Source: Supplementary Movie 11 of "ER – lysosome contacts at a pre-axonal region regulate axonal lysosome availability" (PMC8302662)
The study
The authors use cultured rat hippocampal neurons to ask how the shape of the endoplasmic reticulum (ER) and its contacts with lysosomes relate to lysosome behaviour in the cell body and axon.

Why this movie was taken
To watch ER and lysosomes together, live, around the start of the axon. First part: three example regions side by side; Sec61β-GFP (green) marks ER, SirLyso (magenta) marks lysosomes with active cathepsin D, TRIM46 (blue, top row only) marks the proximal axon. Imaged for 120 s, every 1.5 s; bars 1 µm. Later part: three rows, control, RTN4 + DP1 shRNAs (knockdown of two ER tubule-shaping proteins) and P180 shRNAs (knockdown of an ER protein that binds microtubules and kinesin-1). LAMP1 (green) marks late endosomes/lysosomes; magenta is a reversible reporter (GB-Rab7 with RA-protrudin) that fluoresces when ER and lysosome proteins are close together; TRIM46 or neurofascin (blue, left column) marks the proximal axon. Bars 5 µm left, 1 µm right. Imaged for 120 s. Arrows mark objects to follow. No clock is printed.

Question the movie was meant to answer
How do lysosomes behave over time relative to the ER and to contact-reporter signal in this region, and does this differ between the three conditions?

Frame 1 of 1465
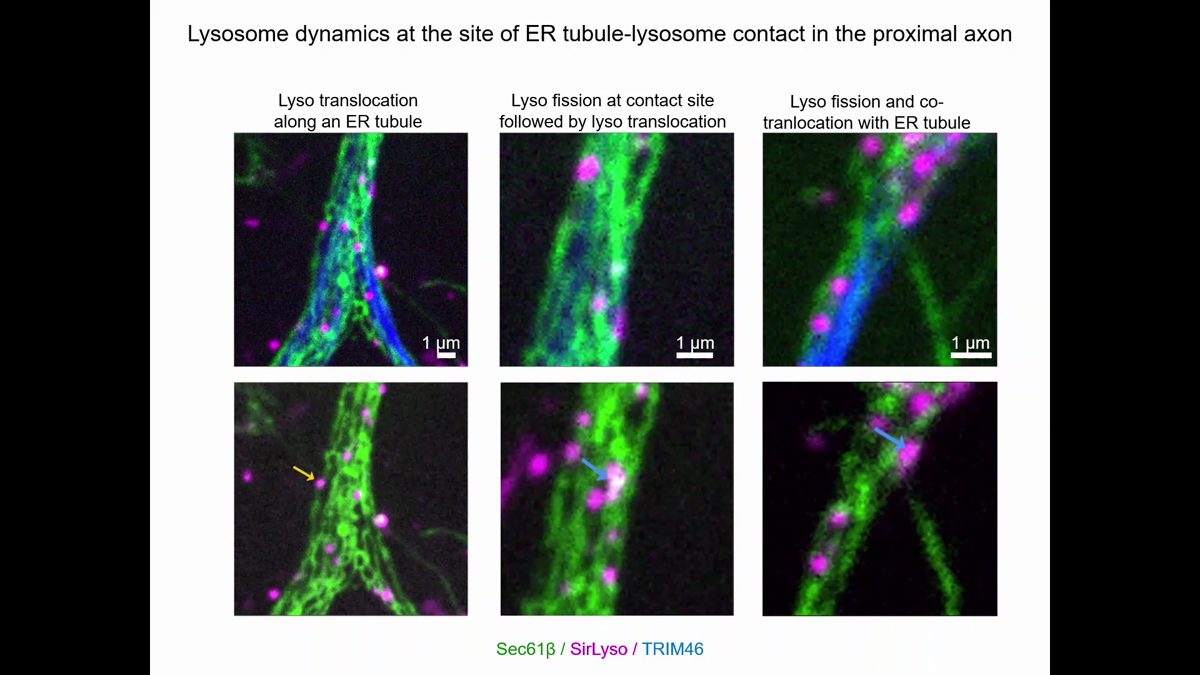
The start of the axon is a gate where lysosomes leaving the cell body must get onto the right microtubules to travel outward. TRIM46 marks that gate; in other work it bundles microtubules into parallel, plus-end-out arrays, along which kinesin-1 can carry lysosomes into the axon. ER tubules share this narrow space, and their membrane proteins can tether lysosomes and recruit motors. In other cells, ER contacts also mark where endosomes divide, which matters here because smaller lysosomes are probably easier to transport. The movie first follows lysosomes against the ER, then asks what changes when ER tubule shaping (RTN4 + DP1) or ER-microtubule linkage (P180) is lost.

At the start, Sec61β shows the ER as long tubules running with the neurite axis, joined into small polygons where the first neurite splits, beside TRIM46-rich bundles. Lysosomes with active cathepsin D are mostly separate, compact bodies on or beside these tubules. The arrowed one in the first region sits at the edge of the ER network; those in the other two are larger or elongated and overlap ER signal, so they could be about to divide, or be two touching lysosomes. Overlap at this resolution shows closeness, not tethering, and no movement can be judged yet.

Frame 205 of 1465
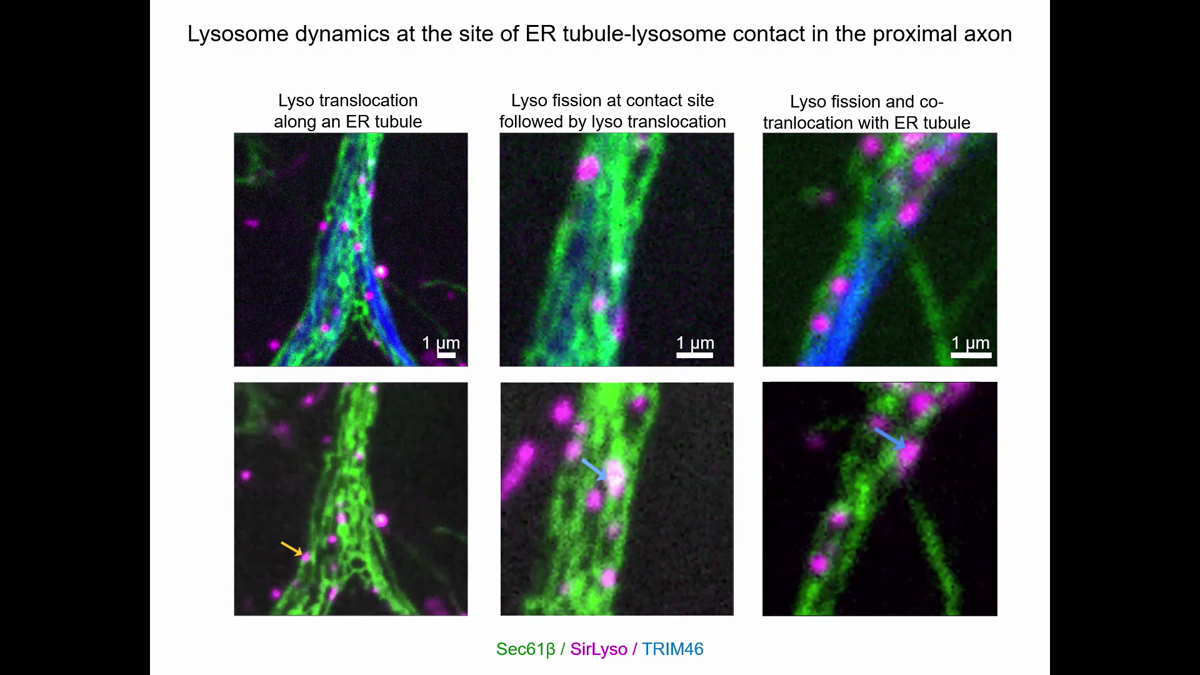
In the first region, a lysosome is being carried in short bursts along the ER's outermost tubule toward the point where the neurite splits. It first stays put while its neighbours shift, then advances about 4.3 µm with at least one further pause, close to that tubule throughout. The advance takes about twenty recorded steps, so it averages near 0.15 µm/s if each step is 1.5 s, slower than an uninterrupted kinesin-1 run usually is. Stop-and-go movement fits a motor that engages, is held back and engages again. TRIM46 signal rises toward the split, so this is probably outward travel, which would favour a kinesin. The ER may guide the lysosome or briefly hold it, or both may simply follow the same microtubules; neither tethers nor motors are labelled. The ER trunk and the small polygons at the split largely persist, so bulk ER flow is unlikely to explain the movement. A larger lysosome at the neurite's edge hardly moves, so lying near ER is not enough for transport.

In the second region, lysosomes nearby have shifted, but the arrowed elongated one has not divided. The third region has not started playing, so its stillness is not biological.

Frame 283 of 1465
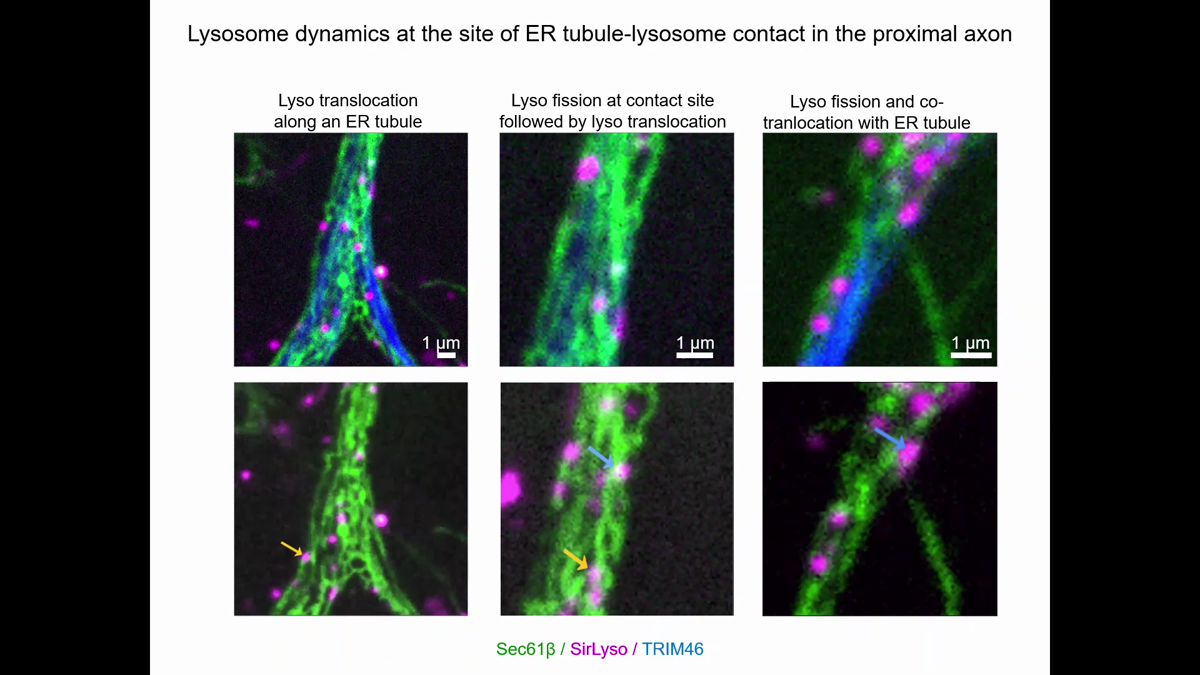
In the second region, the arrowed lysosome appears to divide on the ER, and a body then travels away along the neurite. The elongated lysosome first becomes lobed, then compact as other lysosomes line up close behind it, and then resolves into two cathepsin D-positive bodies beside the same Sec61β-rich tubule. Motor pulling on one end while ER holds the other could produce this split, as ER contacts promote fission of endosomal tubules in other cells (PMC5412567). But no fission machinery or tether is labelled, and with a line of lysosomes arriving, touching bodies coming apart would look the same.

The traveller's identity is also uncertain. One step after the split, one body still sits where the new product had been, and the one marked as the product lies about 0.7 µm farther on. The two then move close together to roughly 2.5–3 µm from the site, so the elongated traveller is probably a pair rather than one stretched lysosome. The body left behind shifts about 1 µm the opposite way and returns about half of it, so any hold on it is loose. ER tubules along the path rearrange, opening a loop. The first and third regions are not playing, so their stillness is uninformative.

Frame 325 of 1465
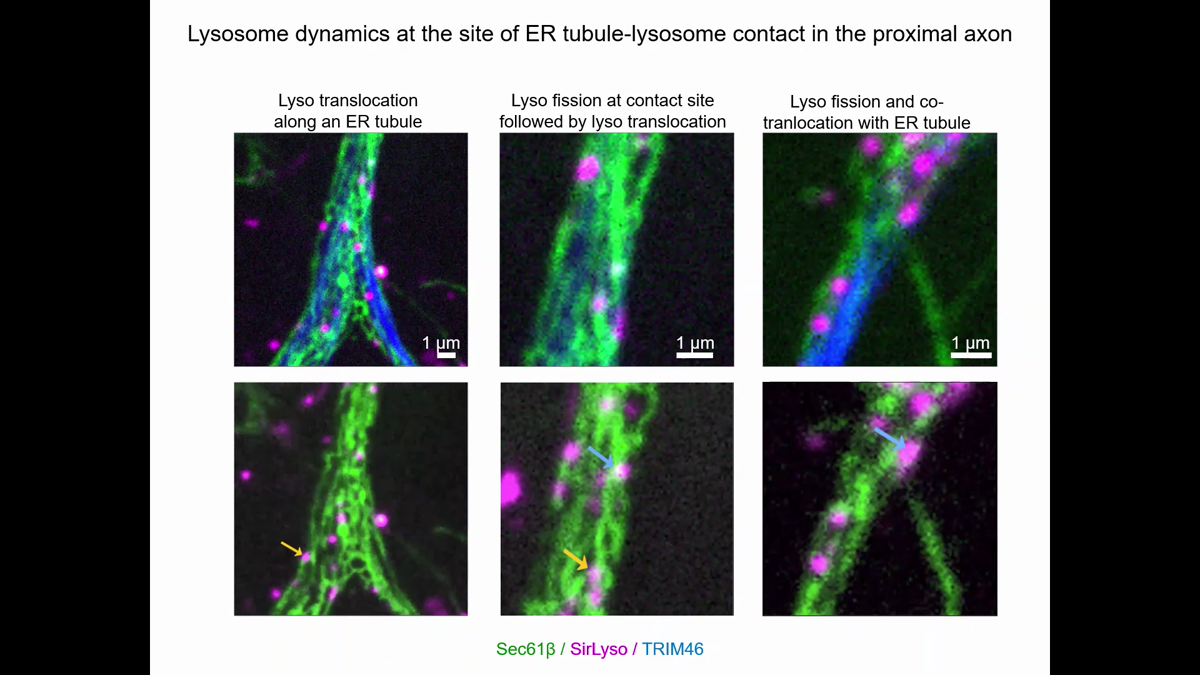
Nothing has measurably moved in this interval: in the third region, the arrowed lysosome is still one elongated body at the edge of the ER trunk and has not divided. Its fainter tail points toward the near end of a thin, Sec61β-positive strand beside the trunk, and two rounder lysosomes farther along the TRIM46-rich neurite hold their places. The slightly stronger Sec61β signal appears across the whole lower view with the same layout, so it is probably a display or exposure change rather than ER growth.

The tail could be membrane drawn out before division, or a second, dimmer lysosome touching the first. The two would look alike until the parts separate. If a part leaves with an ER tubule attached, that would suggest physical coupling more strongly than travel along a stationary tubule; in other cells, moving lysosomes can pull ER tubules with them. The other two regions are held still, so they do not show whether their lysosomes stopped.

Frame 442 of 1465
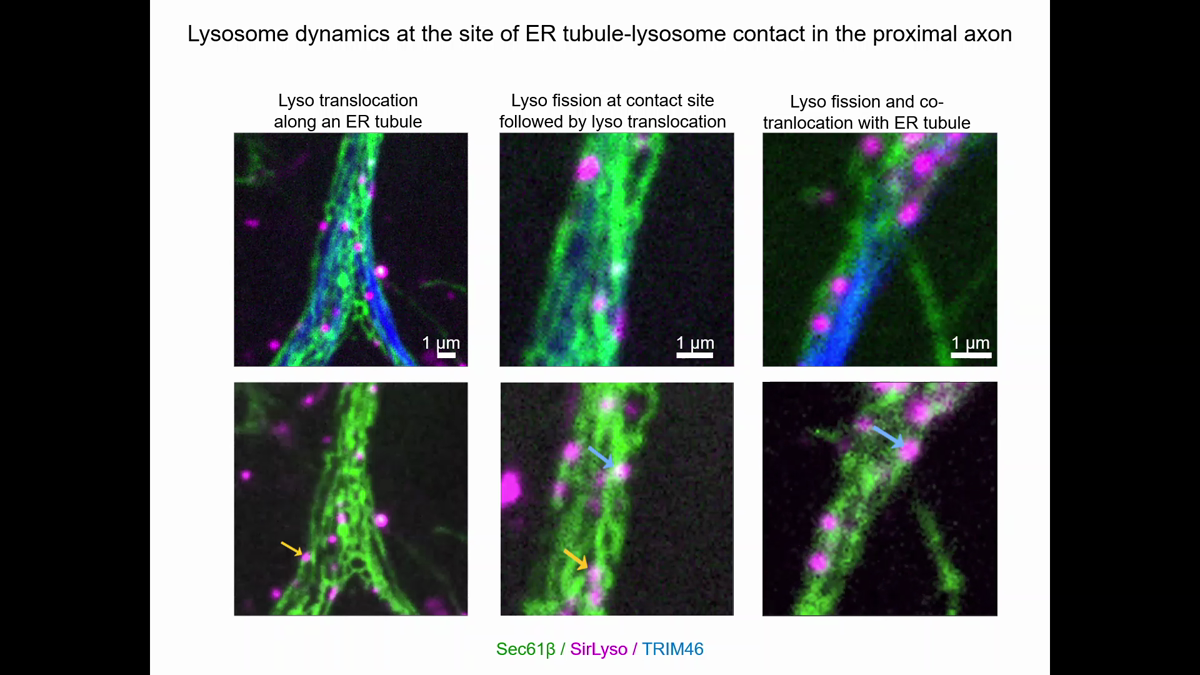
In the third region, the arrowed lysosome gains a neighbour and then gives up a small body, which leaves along the neurite. A lysosome first comes down from the wider part of the neurite and merges with or overlaps the arrowed one; the joint body becomes broad, and its cathepsin D signal rises by about a fifth. It then draws out a dimmer tail, which separates into a small body about 0.8 µm away. That body pauses briefly near 1 µm and then covers about 1.2 µm in one step before leaving the field. The parent ends compact, with its signal back near the starting level. Division after fusion would give this sequence, but so would a passing lysosome that touched and moved on, so the split remains probable rather than shown.

TRIM46 begins just beyond the parent and strengthens along the body's path, so this is probably outward travel into the axon by a kinesin. The path overlies the TRIM46-rich bundle, whereas two lysosomes beside it hardly move, so being on the right microtubules may matter as much as size. The extra arrow marks an ER tubule said to travel with the body. Sec61β lies beside it, but the crowded trunk hides a distinct moving tip, so coupling is not proven.

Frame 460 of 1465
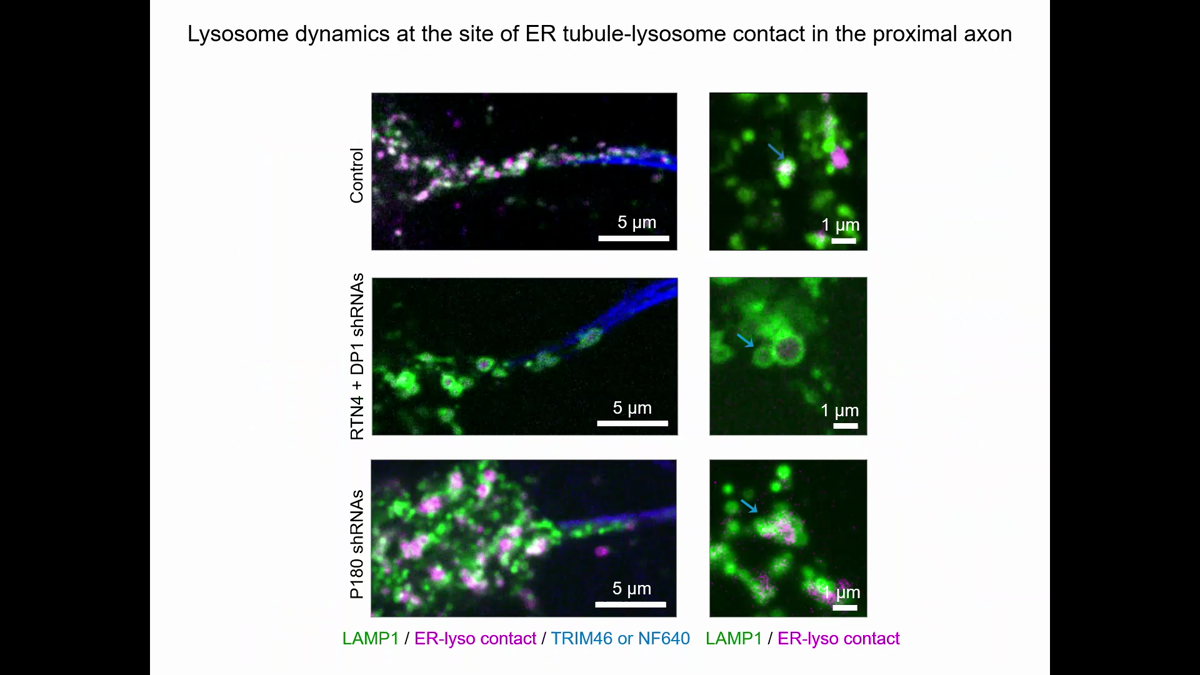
The movie now moves to other neurons, so this is a new starting point for asking how ER shape and microtubule linkage affect lysosomes entering the axon. In the control, many small LAMP1-positive bodies line up from the cell body into the marked proximal axon, and many carry contact-reporter signal, so protrudin on the ER and Rab7 on lysosomes lie close together along this route.

With RTN4 and DP1 reduced, LAMP1 outlines fewer, swollen rings, some over 1 µm wide, with weak reporter signal. Loss of tubular ER probably leaves fewer contacts where lysosomes can divide, so they stay large. Reporter signal inside some rings may come from membrane above or below focus.

With P180 reduced, lysosomes crowd the cell body in contact-rich clumps, while the few in the axon show less signal. Contact may therefore persist without productive transport, perhaps because the ER is poorly linked to microtubules. Single cells, differently framed, cannot establish this, and no movement can be judged yet.

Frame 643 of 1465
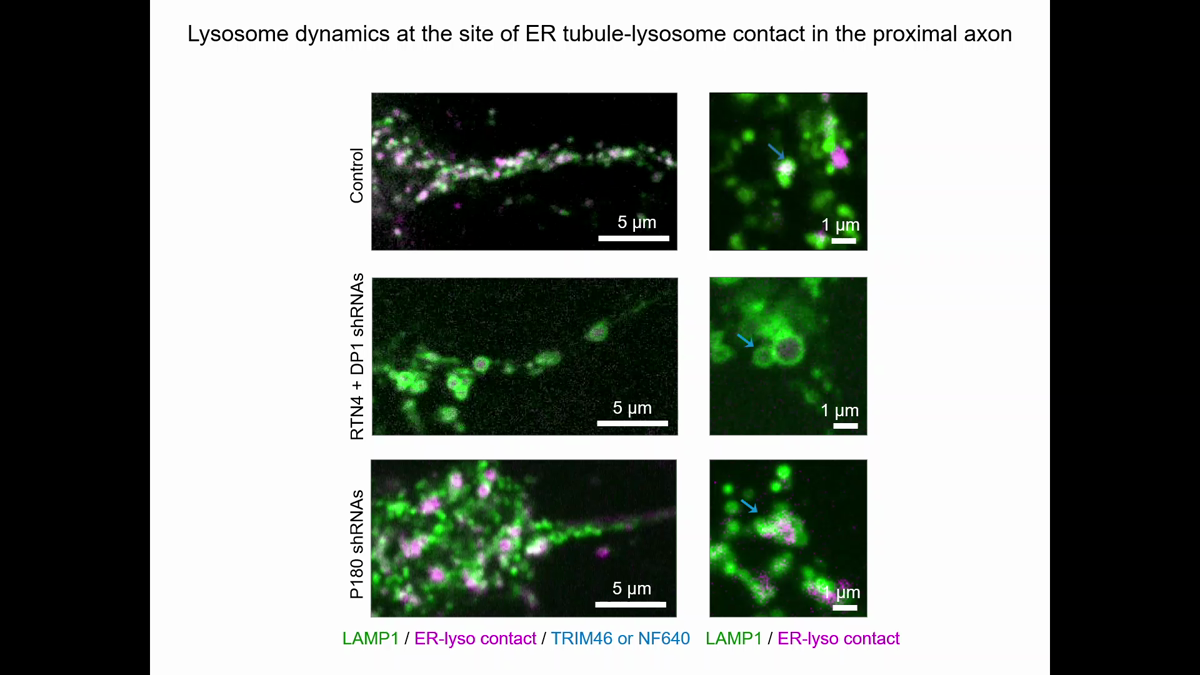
In the control, the proximal axon works as a busy route: small LAMP1-positive bodies keep changing places along it, many still carrying contact-reporter signal. A contact-rich group drifts about 1 µm back toward the cell body, so close ER apposition does not prevent movement or fix its direction, although other contact-rich bodies near the axon's base stay put. Crowding hides individual tracks, so net outward flow cannot be read.

With RTN4 and DP1 reduced, the swollen lysosomes mostly hold their places. The outermost creeps about 0.9 µm outward and shortens from about 2.3 to 1.9 µm. Small, faint LAMP1-positive carriers already shift along the axon ahead of it, so the tracks still work and the block is probably one of size. A beaded strand then appears between the swollen body and these carriers, and its brightest part moves outward by nearly 1 µm. Motors may be drawing a membrane tubule from the body, or a carrier may have joined it.

With P180 reduced, most contact-rich clumps in the cell body remain in place, with only slight rearrangement in the short axonal row. This supports contact without productive transport. The axon marker is shown only at the start, so its disappearance is not biological; the enlarged regions are not playing yet.

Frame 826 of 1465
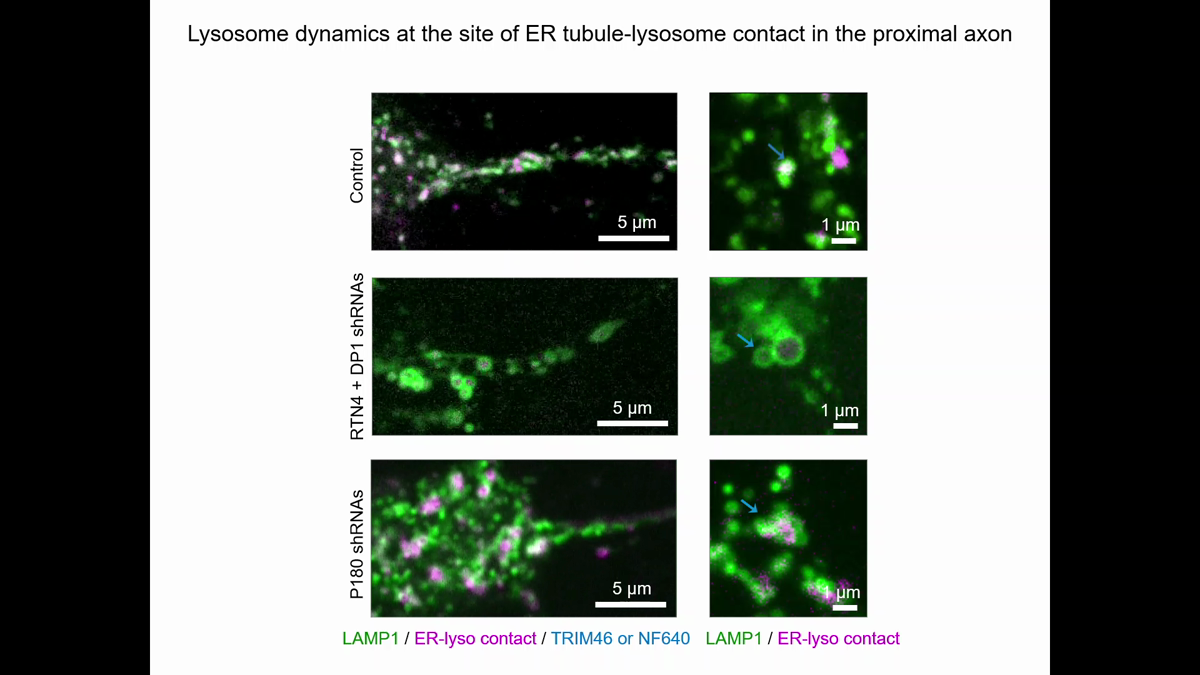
With RTN4 and DP1 reduced, the outermost swollen lysosome is being stretched along the axon, but it makes no sustained run. The strand ahead of it first breaks up: its brightest part is drawn back about 2 µm toward the swollen body and ends as a short stub, while a small LAMP1-positive body farther out slips from view, returns and then hovers there. The retreat fits a membrane tubule recoiling toward its source. The outer body could be a fragment cut from the strand or a separate carrier, so division of thin membrane is not excluded. The swollen body then lengthens from about 1.9 to 2.4 µm and advances under 0.5 µm, so its earlier rounding was reversible. Motors are probably pulling a body too large to move freely, although squeezing through a narrow axon would also elongate it. Behind it, an elongated patch resolves into several rounded bodies, which could be division but fits touching lysosomes spreading apart equally well. A ring at the axon's base barely moves.

In the control, small lysosomes keep reshuffling along the axon, yet a contact-rich body at its base and a contact-rich cluster farther out largely persist. Contacts may also hold lysosomes in place, as an ER tether does in other cells (PMC8316374). With P180 reduced, the contact-rich clumps and the short axonal row remain nearly static. The enlarged regions are still not playing.

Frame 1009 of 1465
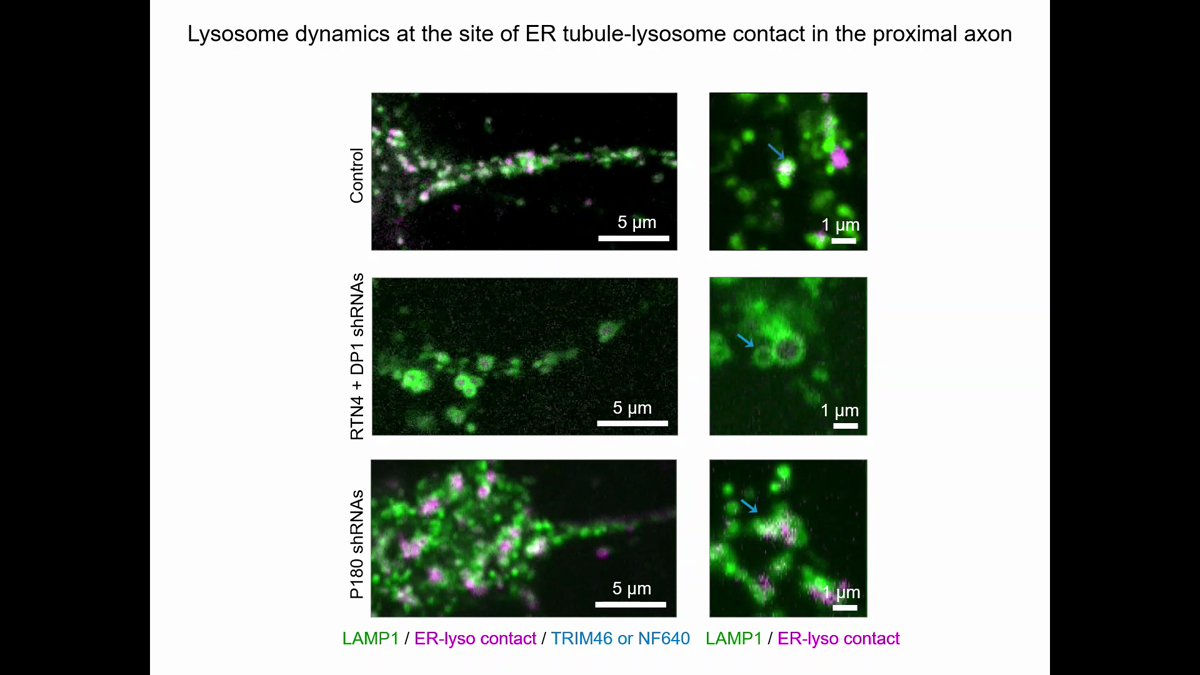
With RTN4 and DP1 reduced, the outermost swollen lysosome recoils from its stretched shape without moving on, so the pull on it produces neither a large product nor a run. It reaches about 2.6 µm long, shortens to about 1.7–1.8 µm and creeps only about 0.3 µm. A thin LAMP1-positive strand reappears ahead of it along the axon, then shrinks to a short point. Stretching, strand formation and recoil now look like repeated, reversible attempts. Motors probably draw membrane outward, and cutting may fail because the ER tubules that would support fission are scarce.

Separately, a small LAMP1-positive body enters from farther out in the axon and runs about 2 µm back toward the swollen one, stopping beside the faint strand. Small carriers therefore still move here, at least inward, and some of the strand's changes could be carriers coming and going. The swollen rings behind it stay near the axon's base.

In the control, small lysosomes keep reshuffling around the persistent contact-rich cluster, which opens briefly into a loop and then compacts. The cluster therefore seems to be a lasting site with changing contents or arrangement, although crowding hides entry and exit. With P180 reduced, contact-rich clumps and the axonal row still barely move. The enlarged regions show no interpretable movement yet.

